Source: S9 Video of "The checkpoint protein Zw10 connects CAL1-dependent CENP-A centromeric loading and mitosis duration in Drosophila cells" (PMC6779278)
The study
The authors use cultured Drosophila S2 cells to study how the centromeric histone CENP-A is loaded by its chaperone CAL1, and whether this is related to the progress of mitosis and to spindle assembly checkpoint proteins. They change protein levels by overexpression or RNAi and film living cells.

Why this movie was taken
It is the control for a knockdown of Zw10, a checkpoint protein of the RZZ complex. The cells were treated with control dsRNA for 72 h, so Zw10 was not targeted; a companion movie shows Zw10-depleted cells. The cells stably express H2B-GFP, which marks chromatin (appears green), and mCherry-Tubulin, which marks microtubules including the spindle (appears grey). Single panel, widefield DeltaVision microscope, 60X objective, 25 °C, z stacks with 1 µm steps. One frame every 3 min; the printed clock runs from 0 to 36 min (13 frames), a clip from a 16 h recording. Scale bar 5 µm.

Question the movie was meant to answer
How do the chromatin and microtubules of a control cell change over time during mitosis, and how long does mitosis take?

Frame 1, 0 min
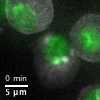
The central S2 cell is entering mitosis, probably in late prophase. Its H2B-GFP chromatin still fills a rounded nucleus that largely excludes tubulin, with about half the cytoplasmic signal, so the envelope has probably not yet opened. The mCherry-Tubulin is already concentrated in bright foci against the nuclear edge, one on one side and at least two near the opposite side. These are most likely centrosomes maturing into asters; S2 cells often carry extra centrosomes, so more than two foci would not be unusual. The chromatin is coarsely granular throughout, which fits early condensation; the brightest spot on the nuclear margin is mainly a tubulin focus overlapping it, not a denser chromatin domain. The neighbours look like interphase cells, with diffuse or cortical tubulin, smoother chromatin and one bright patch, probably clustered pericentric heterochromatin.

Normally, microtubules from these poles capture kinetochores once the envelope becomes permeable, and chromosomes congress to a metaphase plate. Unattached kinetochores recruit the RZZ complex, including Zw10, which brings in dynein–Spindly and helps retain Mad1–Mad2. This checkpoint holds back the APC/C, so cyclin B and securin persist until attachment is complete.

With Zw10 not targeted, this cell should show the normal timing from entry to chromatid separation. That is the baseline for asking whether losing Zw10 shortens mitosis, and whether mitotic duration matters for CAL1-mediated CENP-A loading.

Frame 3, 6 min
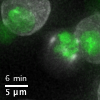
The cell has moved from late prophase into prometaphase, and most of the change came in the last 3 min. At 3 min the H2B-GFP chromatin still filled a smooth, rounded nucleus. By 6 min it has compacted into bright, uneven clumps with gaps between them, as expected from condensin-driven folding of the chromosomes.

Tubulin signal in the chromatin region has risen from about half the cytoplasmic level at 3 min to above it at 6 min, so the envelope has very probably become permeable in this interval and soluble tubulin or microtubules are reaching the chromosomes. In other Drosophila cells it opens mainly near the poles, leaving remnants around the spindle; these markers cannot show where it opened here.

Two strong tubulin foci flank the chromatin. A third compact spot lies where this cell abuts its neighbour and could belong to either cell, so the case for extra centrosomes still rests mainly on the paired foci at 0 min. S2 cells often cluster extra poles later, partly through the kinesin-14 Ncd. The chromosomes form no plate yet, so many kinetochores are probably unattached, with RZZ keeping the checkpoint active. Mitotic timing can start from about 3–6 min.

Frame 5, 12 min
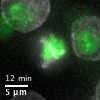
The cell is still in prometaphase, but its asters have become a spindle that engages the chromosomes. The change was already under way at 9 min, when mCherry-Tubulin was denser inside the clumped chromatin than around it and formed an irregular network there, with one focus still outside. By 12 min this network has become thick microtubule bundles that run from two poles on one side into the H2B-GFP mass and meet inside it, and a short third arm ends in a tubulin-rich spot at the opposite edge that is probably another pole. This strengthens the earlier inference that the envelope has opened.

The bundles probably combine centrosomal microtubules with ones nucleated around chromatin and amplified by augmin, which is important in S2 spindles. The Y-shaped layout suggests the spindle is multipolar. The poles moved too far between frames to match each to an earlier focus.

The chromosomes have drawn into one roughly triangular mass without a plate, as expected if poles pull in several directions. Some kinetochores are therefore probably unattached or wrongly attached, keeping the checkpoint active 6–9 min after probable envelope opening.

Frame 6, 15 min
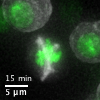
The cell is turning its Y-shaped array into a spindle with one dominant axis, although it is still in prometaphase. The two strongest poles now lie on opposite sides of the chromosomes, and their separation has grown from about 6 to 9 µm in 3 min. Thick mCherry-Tubulin bundles from both meet within the chromatin. Sliding of antiparallel microtubules by the kinesin-5 Klp61F probably contributes, though rotation of a tilted spindle into view could account for some of the apparent lengthening.

A third pole, almost as bright as the main two, lies off this axis and still sends its own short bundle into the chromosome mass, so the spindle remains multipolar. The lower pole is also forked; the fork may be two asters being drawn together, by Ncd for example.

The H2B-GFP mass has opened into lobes flanking the central bundle, with arms projecting outward. This suggests chromosomes are beginning to gather across the new axis, but there is no tight plate and no chromatid separation, consistent with a checkpoint still active.

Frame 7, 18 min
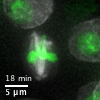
The cell is congressing its chromosomes onto a nearly bipolar spindle, moving from prometaphase toward metaphase. Most H2B-GFP chromatin has gathered in 3 min from separate lobes into a band about 6.5 µm wide across the spindle axis. Kinetochore fibres and chromokinesin-driven ejection of the arms probably both contribute.

The lower fork has closed into one tapered mCherry-Tubulin bundle with faint spots beside its tip, which supports the earlier idea of pole clustering, probably by Ncd and dynein. The opposite half remains broad, with the off-axis focus still beside its main pole. Spindle length has stayed near 9–10 µm, so this interval was mainly reorganisation rather than elongation.

Alignment is incomplete. Chromatin strands extend toward the split side, and a small clump lies about 4 µm from the band, perhaps a chromosome attached to only one pole or a tiny fourth chromosome. Its kinetochores could sustain the checkpoint, and no sister separation is visible some 12–15 min after probable envelope opening.

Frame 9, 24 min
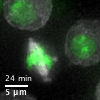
The cell is holding in late prometaphase, with a stable main spindle that is still correcting chromosome positions and attachments. Its two main poles stay about 9–10 µm apart while the axis turns by roughly 15°, perhaps through astral microtubules and cortical dynein, although whole-cell rotation could do the same.

The off-axis tubulin focus changes its allegiance. Over 6 min it moves from about 4 to 7 µm from the main pole it had flanked, while its distance to the opposite pole shrinks from about 7.5 to 4.5 µm. It is now small and faint beside the chromosomes. It is probably an extra centrosome that has lost most of its spindle attachments and may be on its way to joining the other pole, perhaps drawn by Ncd or dynein, so chromosome segregation could still be essentially bipolar.

The stray H2B-GFP clump, still projecting at 21 min, is no longer separate, so it has probably joined the main mass or moved in depth. The chromatin has narrowed across the spindle into a broad wedge reaching toward one pole, with short projections toward the other, but no gap separates sisters. The checkpoint, supported by RZZ in this control, is therefore probably still active 18–21 min after probable envelope opening.

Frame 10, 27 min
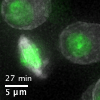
The cell is probably at or just past the start of anaphase, although its sisters are not yet visibly apart. Over 3 min the H2B-GFP mass narrows across the spindle by nearly a fifth (half-maximum width about 4.2 to 3.5 µm) as its side lobes pull in, while it lengthens along the axis (about 3.2 to 4.0 µm) and changes from a wedge to a block. Continued congression should shorten it along the axis, so spreading in that direction fits sisters that have begun to move poleward but still overlap in projection. A turn of the whole spindle about its long axis could narrow the mass, but would not by itself lengthen it; chromosome oscillation is another possibility. There is no gap, and pole separation stays at about 9–10 µm, so anaphase B has not begun.

The extra mCherry-Tubulin focus is now a faint streak about 3 µm from its nearer main pole, down from about 5 µm, and so continues toward it, probably through Ncd or dynein.

Without clear separation, checkpoint release cannot be placed exactly, 21–24 min after probable envelope opening.

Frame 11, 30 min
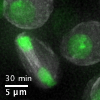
The cell has passed the metaphase–anaphase transition and is in late anaphase, with its sister chromatids pulled into two H2B-GFP masses. Their centres lie about 9 µm apart, with no visible bridge or laggard. The checkpoint has therefore been satisfied, and APC/C has presumably destroyed securin and cyclin B, letting separase cleave cohesin. Covering this distance in 3 min suggests onset close to 27 min, perhaps already under way in that elongated mass.

The masses now sit about where the poles were, and tubulin beyond them is faint, so kinetochore fibres have probably shortened (anaphase A). Their span of about 13 µm exceeds the old spindle length, so Klp61F-driven elongation (anaphase B) probably also contributes. Parallel mCherry-Tubulin bundles form a central spindle, which can position the cleavage furrow, though none is evident yet.

The extra focus is no longer distinct, and division is bipolar. Envelope opening to anaphase took roughly 21–27 min.

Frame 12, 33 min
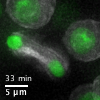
The cell has moved from late anaphase toward telophase and has probably begun cytokinesis. The sister H2B-GFP masses move from about 9 to 11 µm apart, much slower than the initial separation, and have become rounder without a measurable change in area. Continued anaphase B, with Klp61F sliding antiparallel microtubules, can explain the added distance, although cell stretching or the division axis tilting into view could contribute. The rounding suggests trailing arms have been gathered in as each set packs into one future nucleus, where the envelope is probably reforming; the envelope cannot be confirmed with these markers.

The parallel mCherry-Tubulin bundles have drawn into a brighter, narrower, curved central spindle. In Drosophila, Feo (PRC1) and centralspindlin cross-link this midzone, and the RhoGEF Pebble activates Rho1 for actomyosin contraction. The cell's middle has narrowed, mainly where the concave side now closely follows the bundle, which fits a lopsided furrow. The bundle stays continuous, with no distinct midbody, so abscission has not happened.

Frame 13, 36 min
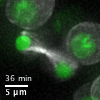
The cell is completing furrow ingression and compacting its central spindle, so it is now in telophase and well into cytokinesis. The sister H2B-GFP masses stay about 10.5–11 µm apart as the pair shifts together, so anaphase B has probably ended. The mCherry-Tubulin bundle narrows from about 1.5 to 1 µm and brightens most midway between the sisters. The tubulin haze on its convex side collapses inward, so the waist is now pinched on both sides, strengthening the earlier furrow reading. Rho1-driven actomyosin constriction is probably squeezing the Feo- and centralspindlin-bundled microtubules into a midbody precursor. The bundle is still continuous, so abscission is not visible.

A compact tubulin focus now sits against one daughter's chromatin, facing away from the midzone, and is probably its centrosome. Both chromatin masses are round but still compact, so the daughters have not visibly decondensed into interphase nuclei.

This control thus goes from probable envelope opening to advanced furrowing in about 30–33 min, mostly spent before anaphase. CENP-A loading itself is not visible here.

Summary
A dividing cell must attach every chromosome to its spindle before separating sisters; the checkpoint, helped by RZZ, delays the APC/C until then. This control S2 cell enters mitosis at 0 min with rounded H2B-GFP chromatin and several mCherry-Tubulin foci, probably extra centrosomes. Between 3 and 6 min the chromatin condenses and tubulin, until then excluded, floods the chromatin region, so the envelope has very probably opened. Microtubules fill the chromosome mass by 9 min, and at 12 min a Y-shaped array suggests a multipolar spindle. From 15 to 18 min the cell organises one dominant axis, probably by motor-driven pole clustering, and gathers most chromosomes across it. Through 24 min it adjusts chromosome positions on a spindle of about 9–10 µm, without a tight plate, while a fading extra focus moves from one main pole toward the other. At 27 min the chromatin narrows across the spindle and lengthens along it, probably the first sign of anaphase. By 30 min the sisters are about 9 µm apart, so the checkpoint has been satisfied. The central spindle then narrows as the furrow ingresses, and by 36 min the cell is in telophase with two compact, rounded chromatin masses joined by a continuous microtubule bundle.

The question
The movie answers this for one cell. The sequence is clear: chromatin condenses (3–6 min), a multipolar-looking array becomes bipolar (12–18 min), sisters separate (by 30 min, probably starting near 27), and the microtubules become a constricted central bundle (33–36 min). Probable envelope opening to visible anaphase takes about 21–27 min, and to advanced furrowing about 30–33 min. Another control of the same study, an H2B-GFP cell without induced CAL1, shows the same interval (tubulin entry at 3–6 min, separation by 30 min). Published S2 cells took 40–50 min from envelope breakdown to telophase (PMC3080273), so this cell is at the fast side. The limits are the 3 min interval, the lack of an envelope marker, an ambiguous chromatin shape at 27 min and an end before abscission. One cell with possible extra poles may not represent the average control, and without quantified Zw10-depleted cells this movie cannot show whether Zw10 changes timing or CENP-A loading.

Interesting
1. The cell builds three spindle arms yet divides into two (12, 15, 18–30 min), with one extra focus switching from one main pole toward the other (18–27 min). Pole clustering could lengthen prometaphase, but the two-focus control cell reaches anaphase after the same interval, so any delay here was small or absent. The third arm is fairly certain; its identity as a centrosome is a guess, and one comparison is weak. Test: mark centrioles, count poles and compare durations with and without Ncd.

2. Anaphase follows without a tight metaphase plate in any frame (24–30 min); the chromatin even lengthens along the spindle at 27 min. The cell may hold a plate only briefly, a tilted spindle may hide it, or 27 min may already be early anaphase. The other control also lacks a thin plate, so this may be usual for these cells at this resolution. Confidence is moderate for the shape and low for the cause. Test: image every 15–30 s in 3D with kinetochore and Mad2 markers.

3. The anaphase spindle lies closer to one side of the cell, and narrowing is first evident there (30–33 min), with both sides pinched by 36 min. Spindle proximity may bias Rho1 activation; in other Drosophila cells microtubule tips touching the cortex locally activate it (PMC6398982). Confidence is moderate for the asymmetry and low for the cause; cell shape or adhesion could also explain it. Test: film Rho1 and myosin reporters with a membrane marker, and displace spindles.

